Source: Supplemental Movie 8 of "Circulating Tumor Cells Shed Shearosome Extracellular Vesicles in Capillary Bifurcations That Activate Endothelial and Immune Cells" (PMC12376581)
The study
The authors push cancer cells through microfluidic channels the size of human capillaries, collect the nucleus-free fragments that come off them (called large extracellular vesicles, LEVs; 1.17–11.32 µm across, mean 4.9 µm), and test how other cell types respond to them.

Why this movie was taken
It belongs to the co-culture experiments, in which purified LEVs from MDA-MB-231 human breast cancer cells are added to human umbilical vein endothelial cells (HUVECs). HUVECs are stained with CMFDA cell tracker (green) and LEVs with CMTPX cell tracker (red); this is the reverse of the colours in the paper's still images. Both dyes label cytoplasm. In the methods, the usual mix is three cells per LEV, with 16 h of co-culture for uptake studies; whether this movie follows that is not stated. Single panel, 8 frames. No inhibitor treatment is mentioned. Frame interval, microscope, time since LEV addition and scale are not given, and no clock or scale bar is visible.

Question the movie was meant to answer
Where are the LEVs relative to the endothelial cells, and how does each behave over the recording?

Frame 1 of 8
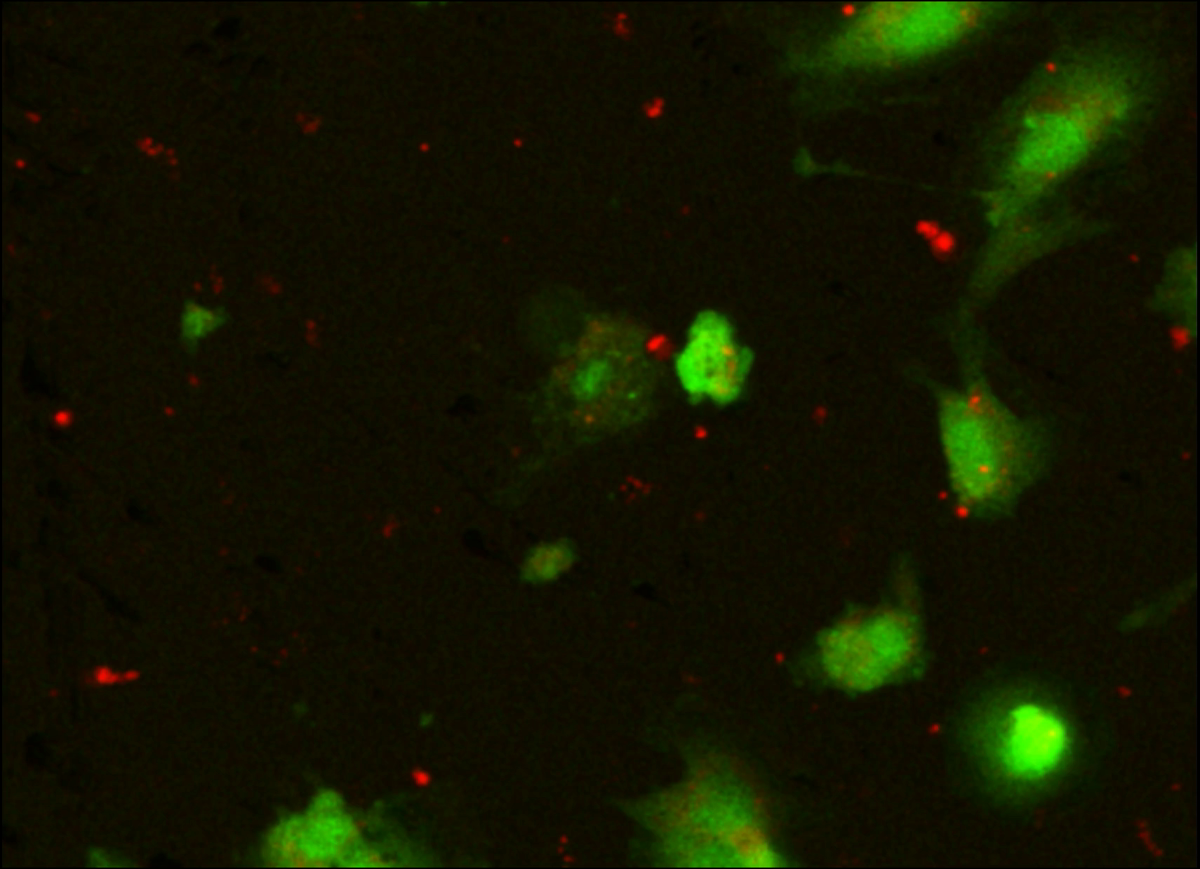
Human endothelial cells here share a dish with nucleus-free fragments of MDA-MB-231 breast cancer cells, shed when those cells were squeezed through capillary-sized channels. Each partner carries its own cytoplasmic dye, trapped by reaction with intracellular thiols: CMFDA in the HUVECs, CMTPX in the LEVs. In vessels, endothelial cells form a continuous lining and can take up particles by endocytosis, macropinocytosis or, for larger ones, phagocytosis-like engulfment. The experiment asks whether LEVs stay outside, stick to, or enter these cells.

The HUVECs are sparse rather than a closed monolayer. Several are spread, one trailing a long thin process toward a neighbour, while a compact, lobed, CMFDA-bright cell is poorly spread, perhaps retracting, blebbing or only loosely attached. Beside it lies a flat, dim cell with granular contents, and a CMTPX-bright LEV sits in the gap between them, close to both. Most LEVs lie singly or in small clusters on bare substrate, but a few touch cell edges, and CMTPX spots overlap some cell bodies. These spots may be LEV material already taken up, since co-culture has run for an unknown time, but LEVs resting on the surface would look the same in this view. The fainter CMTPX haze in some cells could also be dye transfer or spectral bleed-through.

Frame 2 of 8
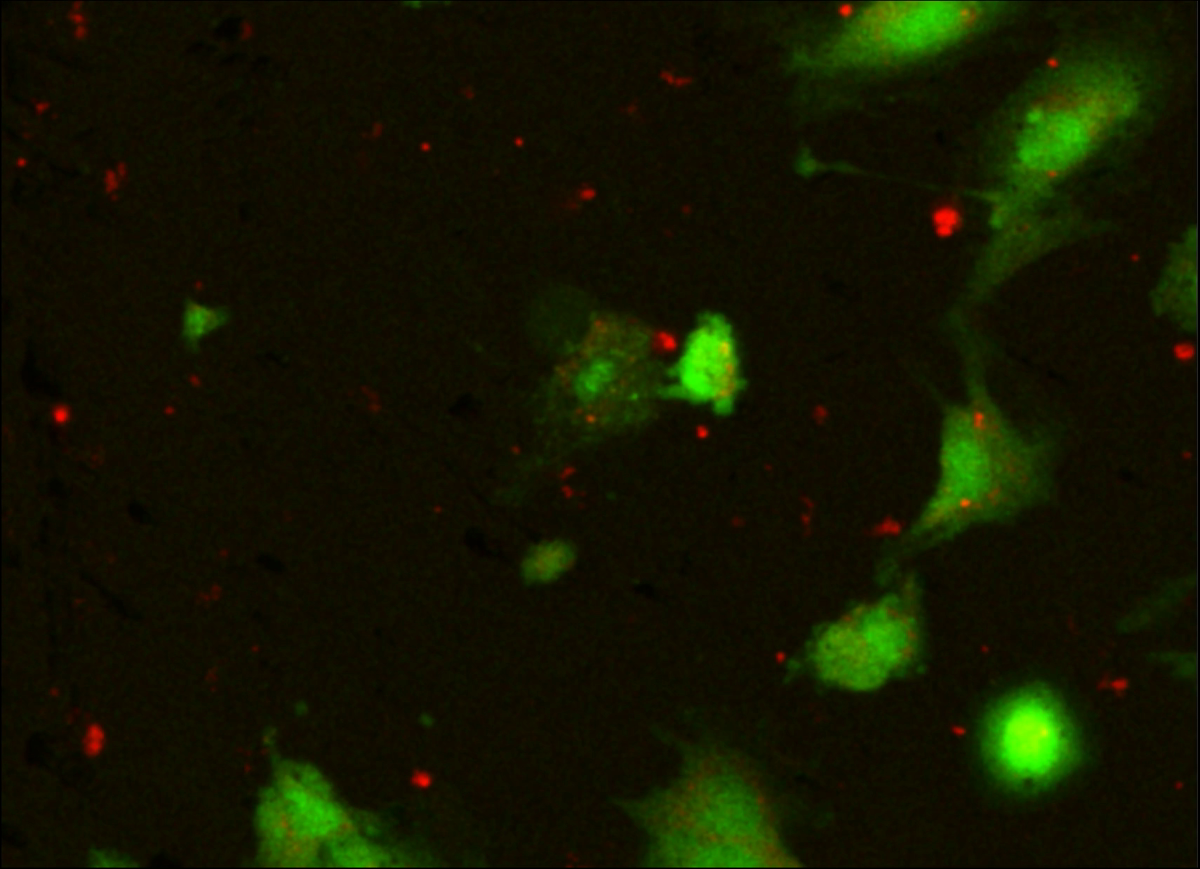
The spread endothelial cell is reaching for the neighbour below it: its lower end tapers into a long tip with a dim, rounded lobe that meets or overlaps that cell's own upward process. Such a shape usually depends on actin polymerisation and adhesions at the far end. How this arm formed is not recorded, because frame 1 repeats the recording's end state and is not an earlier moment. The difference between the two frames therefore shows neither growth of the tip nor spreading over LEVs, and the sequence starts here.

Two bright CMTPX spots lie within this cell's outline, with no matching CMFDA peak, so they are probably LEV material and not bleed-through. Whether they are inside or on the surface is unresolved. A separate LEV cluster rests just beside the tip.

The compact, lobed cell holds out two short processes toward its flat neighbour, one reaching about to that cell's margin. It also carries its own CMTPX-rich patch along the edge facing away from that neighbour, another possible site of bound or ingested LEV material. The LEV between the two cells remains outside both, so closeness alone has not produced visible uptake.

Single LEVs and loose clusters also lie on bare substrate, too far from cells for contact.

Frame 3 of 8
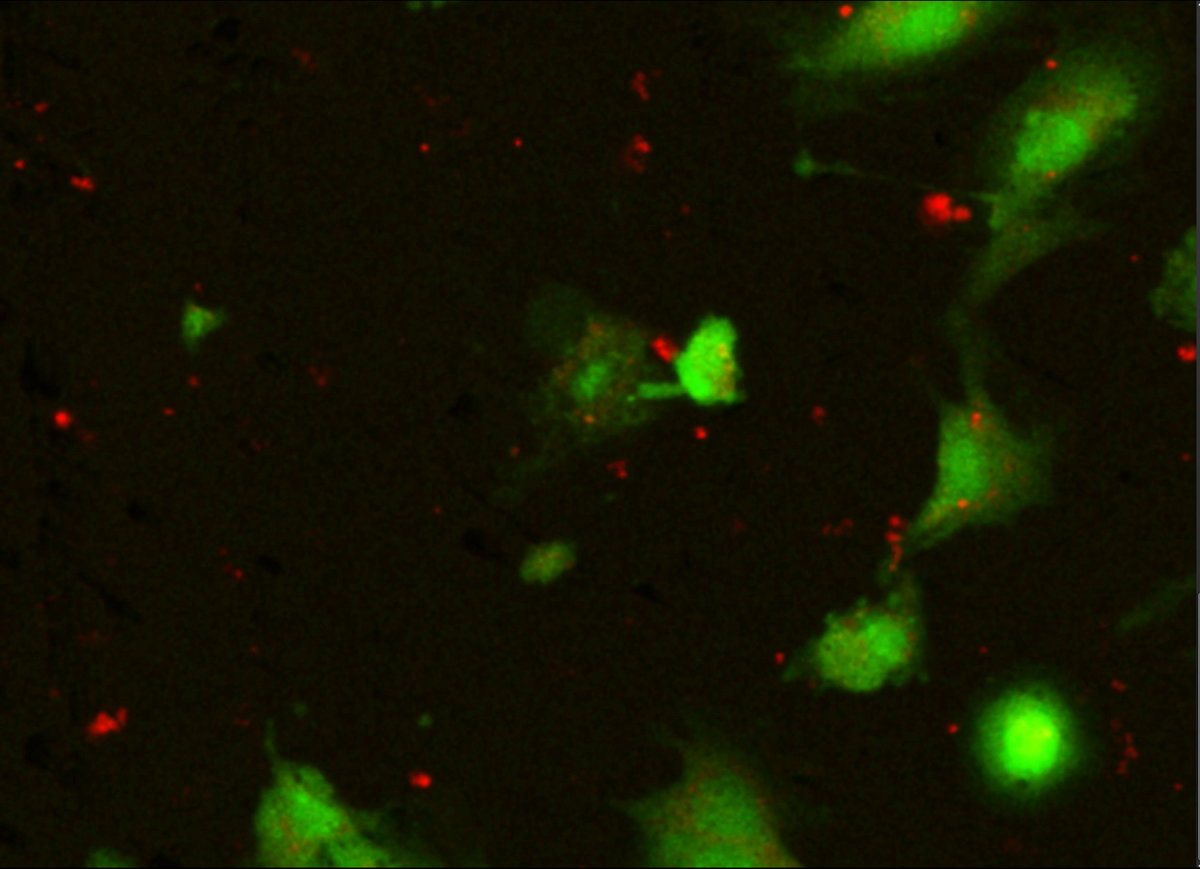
The compact, CMFDA-bright endothelial cell is consolidating its edge. Its small lobes have smoothed into a more triangular body, and the short processes facing the flat neighbour have become one thicker, longer arm that reaches that cell's margin and appears to overlap it. This fits local actin-driven extension with retraction elsewhere, perhaps the cell testing its neighbour for adhesion. The LEV material between them has changed outline and touches the compact cell, but still lies outside both.

The two bright CMTPX spots in the spread cell below the tapered process keep their places within the cell, as attached or internalised material would. By contrast, the large cluster beside the upper cell's thin process has rearranged, with a smaller piece now to its cell-facing side, and LEVs at the spread cell's lower tip now form a chain along it. Clusters far from any cell also shift and reshape, so passive tumbling on loose tethers explains this without cellular pulling. No LEV has clearly been taken up in this interval.

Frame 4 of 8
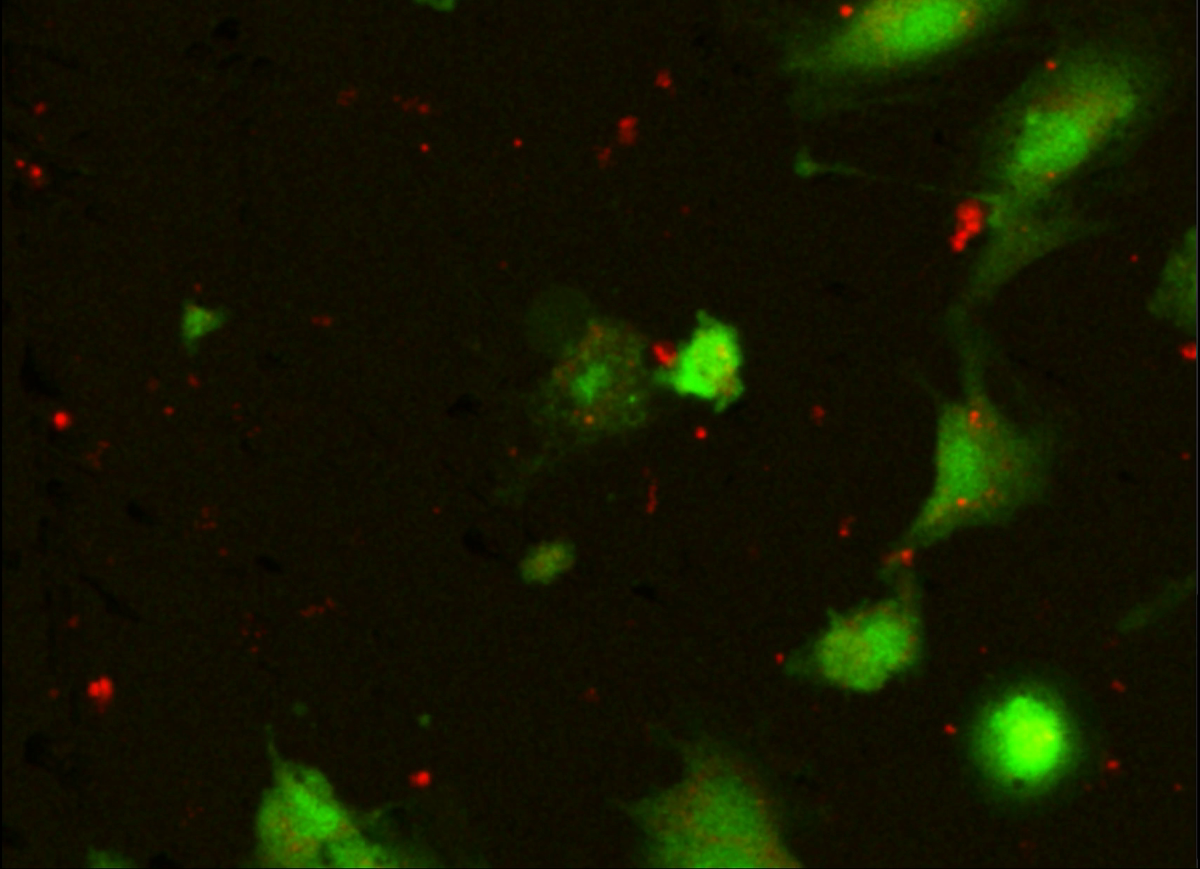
The compact endothelial cell has withdrawn the arm it laid over its flat neighbour, leaving a short stub, while small new projections appear at its upper edge and lower far side. A contact that brief suggests the arm never formed adhesions or a cadherin junction strong enough to resist actomyosin pulling, so the cell is probably still probing rather than settling. The LEV beside the stub has barely moved and remains outside both cells. Staying put while the arm withdrew, it is probably held by the substrate or the cell body.

The large LEV cluster has moved closer to the upper cell's margin and lengthened along it, and the chain at the spread cell's lower tip has gathered into a compact group overlapping the tip. Both could reflect capture by the cell surface, but clusters far from any cell shift just as much, so passive drift followed by sticking fits too. The CMTPX spots within the spread cell keep their positions, and no new uptake is evident.

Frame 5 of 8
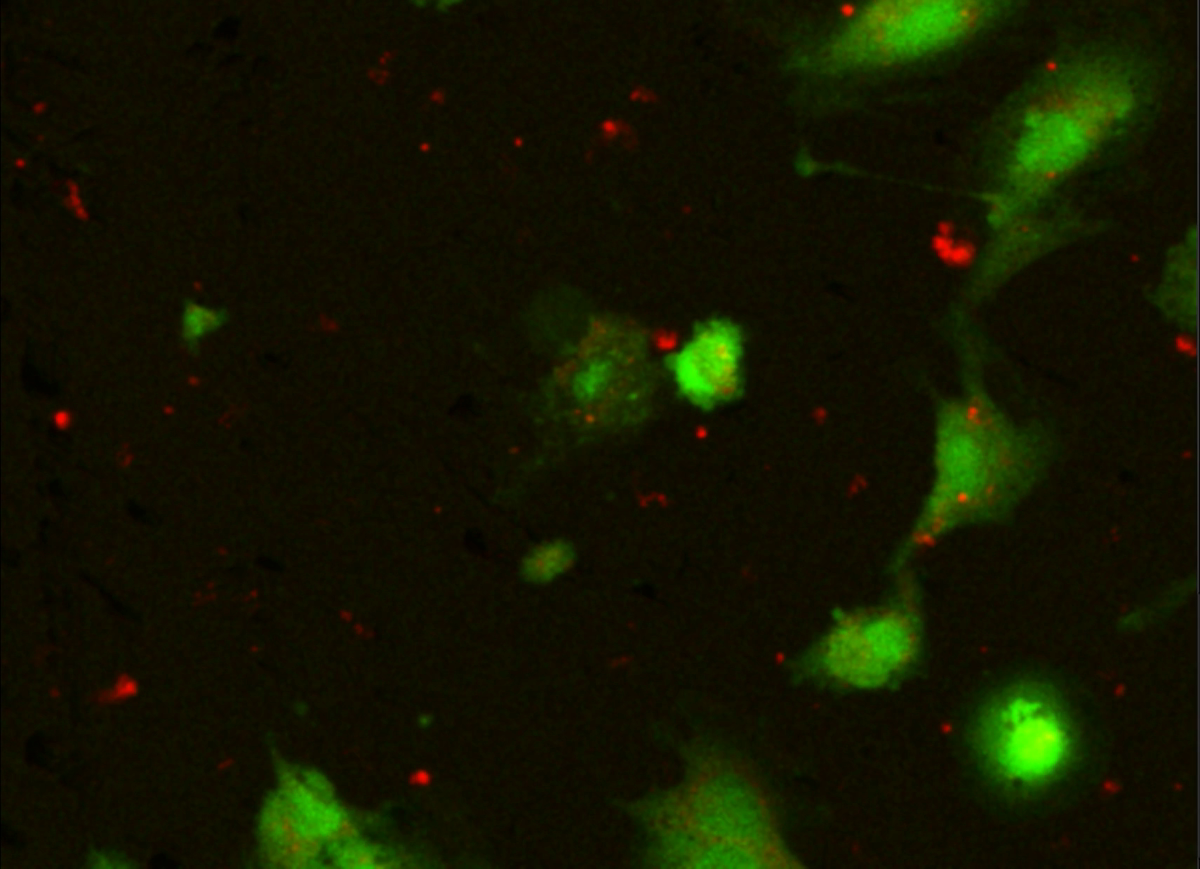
The spread endothelial cell is thinning its lower tip without advancing it: the dim rounded lobe that overlapped the lower neighbour has gone, leaving a slender taper that still reaches that cell's upward process. Withdrawal of the broad end while a thin strand stays attached suggests the contact is weakening, probably because tension in the cell exceeds what its adhesions there can hold. The LEV group that overlay the end of the tip, now partly separated into spots, lies within the outline and nearer the cell body. That inward shift fits LEVs bound to the surface and carried rearward by actin flow, or engulfed and moved inward. Overlap alone cannot distinguish these, and passive rearrangement remains possible.

The large cluster beside the upper cell has curled into an arc and swung off the margin, leaving a gap. This weakens the capture reading in the last note: its contact was loose or incidental, and clusters far from cells reshape similarly.

The compact cell has absorbed its projections into a rounder body and shortened its stub further, so it is probably still failing to spread. The adjacent LEV has shifted slightly along the gap, still outside both cells.

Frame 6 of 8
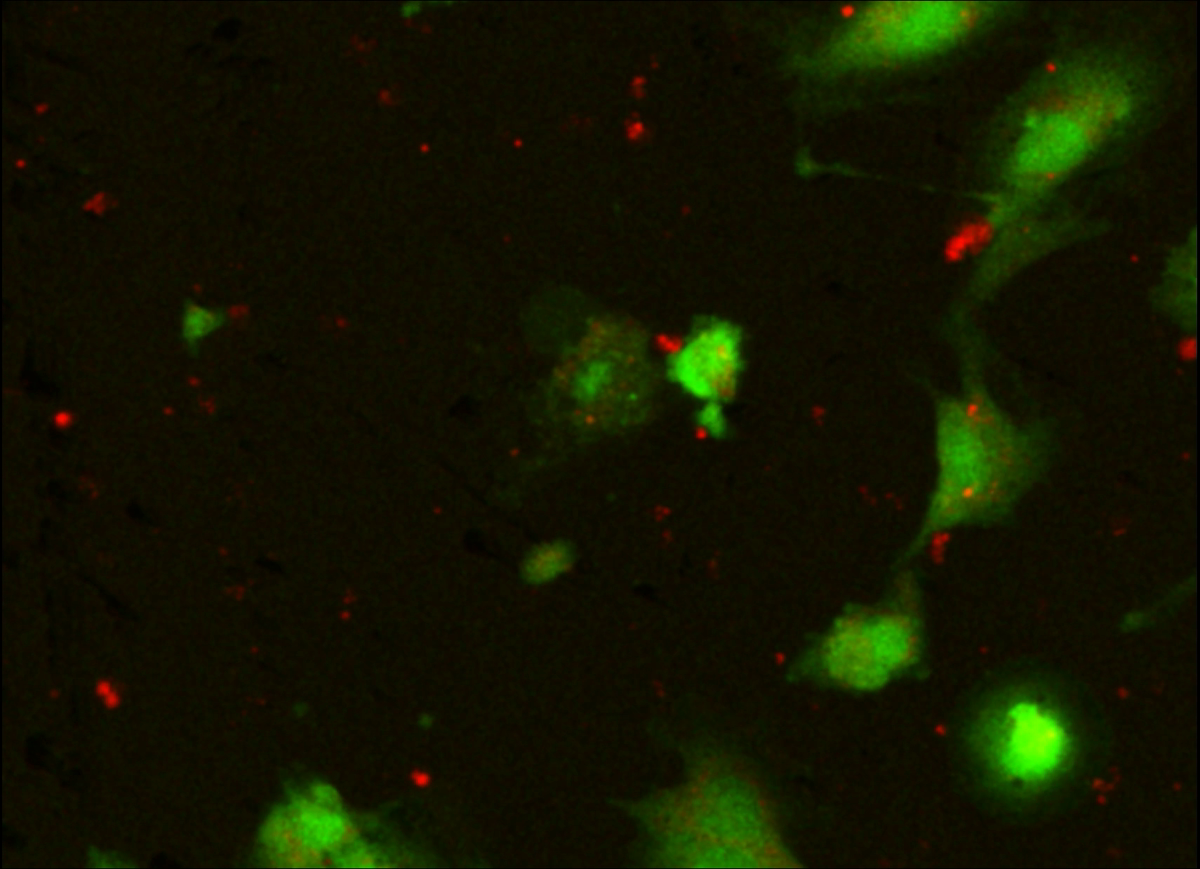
The compact endothelial cell has pushed out a new, narrow-necked, lobed protrusion that ends beside a small LEV. The LEV has stayed in place, so the cell reached it rather than the particle drifting in. The protrusion could be actin-driven or a pressure-driven bleb, and its CMFDA signal shows that cytoplasm has flowed into it. Meeting the LEV may be chance, because this cell has already extended and withdrawn an arm elsewhere. The LEV still lies outside the protrusion, and the one in the gap has only changed outline against the cell body.

The spread cell's tip has thinned further, to a strand toward the lower neighbour. The LEV group there now sits just outside the outline, so the inward transport or engulfment suggested in the last note is unlikely for most of it; it was probably loosely attached or lying over the tip. The two CMTPX spots within the cell move only slightly, remaining the better candidates for firmly bound or internalised material. The large cluster has swung back to the upper cell's margin, again consistent with a loose tether.

A vacuolated, blebby endothelial cell at the edge of the field has drawn in its thin upper process and lost area, so retraction is not confined to cells beside bright LEVs.

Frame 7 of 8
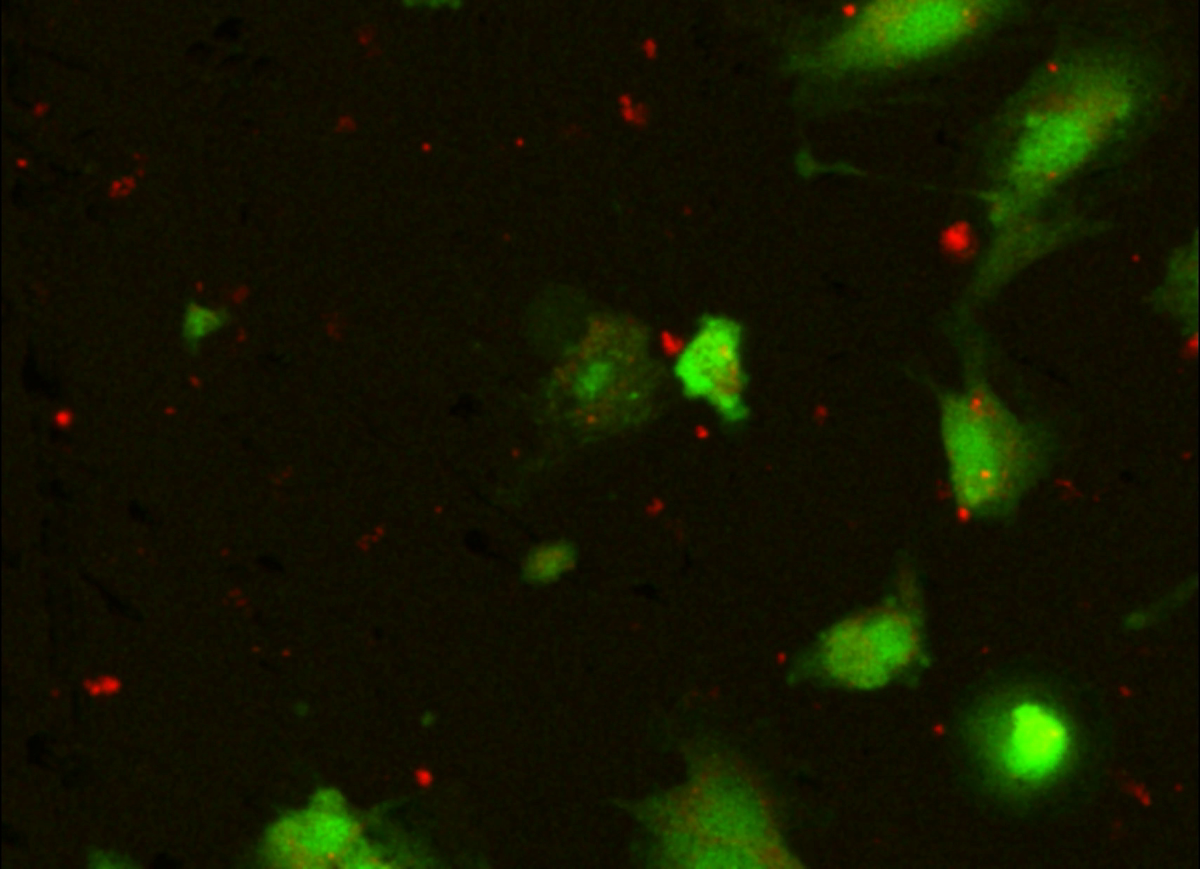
The spread endothelial cell has pulled in its lower tip, so its near-contact with the lower neighbour is lost and that end is now blunt. The tip's adhesions probably released under actomyosin tension, much as with the compact cell's earlier arm. The lower CMTPX spot in its body moved inward with the contraction, while the upper one shifted less. Moving with the cell strengthens the case that the lower spot is bound or internalised.

The LEV group that lay just outside the tip has been replaced by a bright spot on the blunt edge and a fainter one beside it. If this is the same material, part of it was dragged along, suggesting firmer attachment than I allowed last time; drift remains possible.

The compact cell has drawn its lobed protrusion into a broader extension, leaving the small LEV behind in place, so that meeting led to no capture. The large cluster has rounded up and left the upper cell's margin again, and the LEV in the gap remains outside.

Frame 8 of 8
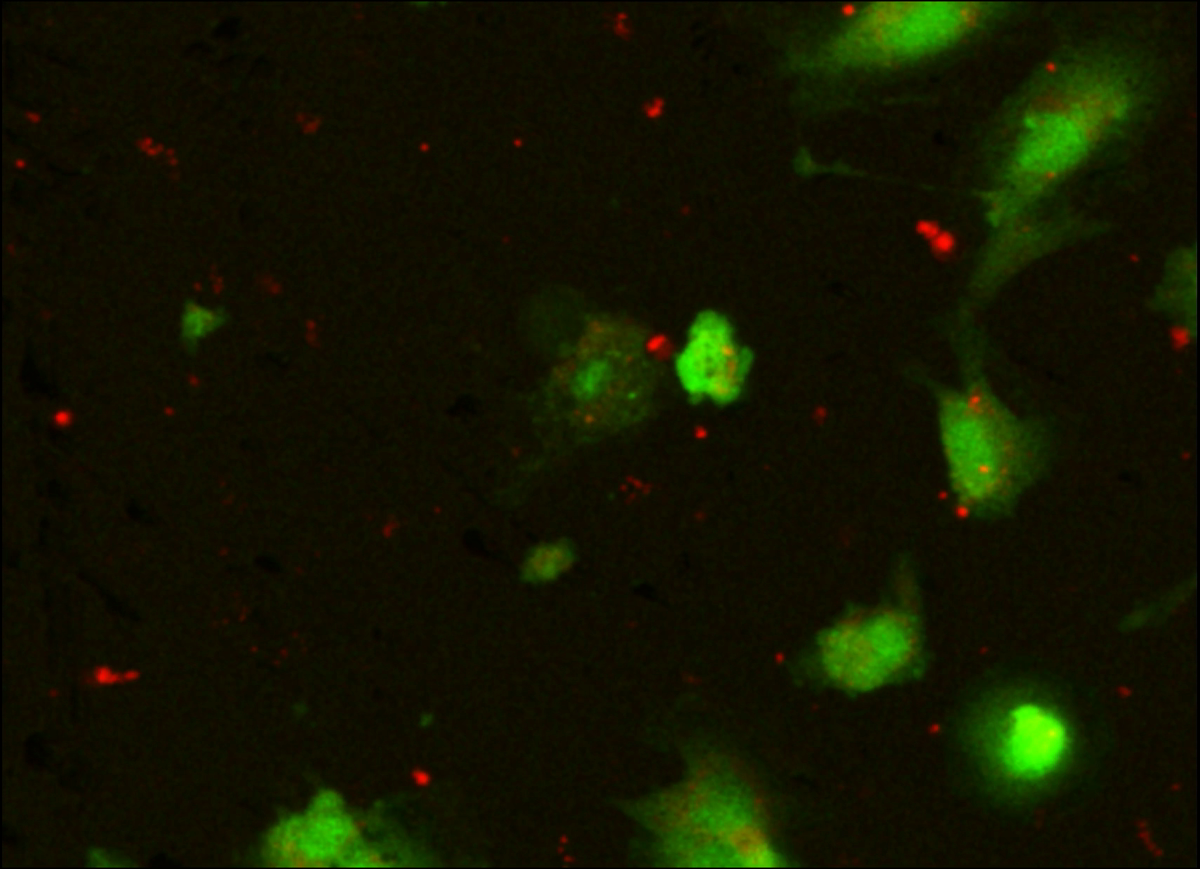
The compact endothelial cell has withdrawn its broad extension into a rounder, lobed body, with a small new lobe on the side away from the flat cell. Repeated extension and withdrawal without lasting spread suggests cortical contractility is outcompeting weak adhesion. The LEV in the gap has parted from this cell and now touches or slightly overlaps the flat cell's margin, so the compact cell was not holding it firmly. Drift or a pull from the flat cell could explain the move; the small LEV nearby stayed put.

The spread cell is nearly still. The lower CMTPX spot within its outline shifts slightly farther inward, while the upper spot and the LEV on its blunt edge nearly keep their places, supporting stable attachment there. The fainter material beside that edge is now a single compact spot, either gathered or replaced by another LEV. The large cluster has opened into distinct bodies farther from the upper cell, again showing loose association.

This frame is the same moment as frame 1, so the recording holds seven distinct time points. Across them the HUVECs remodel continually while most LEVs stay outside or move passively. A few appear bound or possibly internalised, but no complete uptake event is resolved.

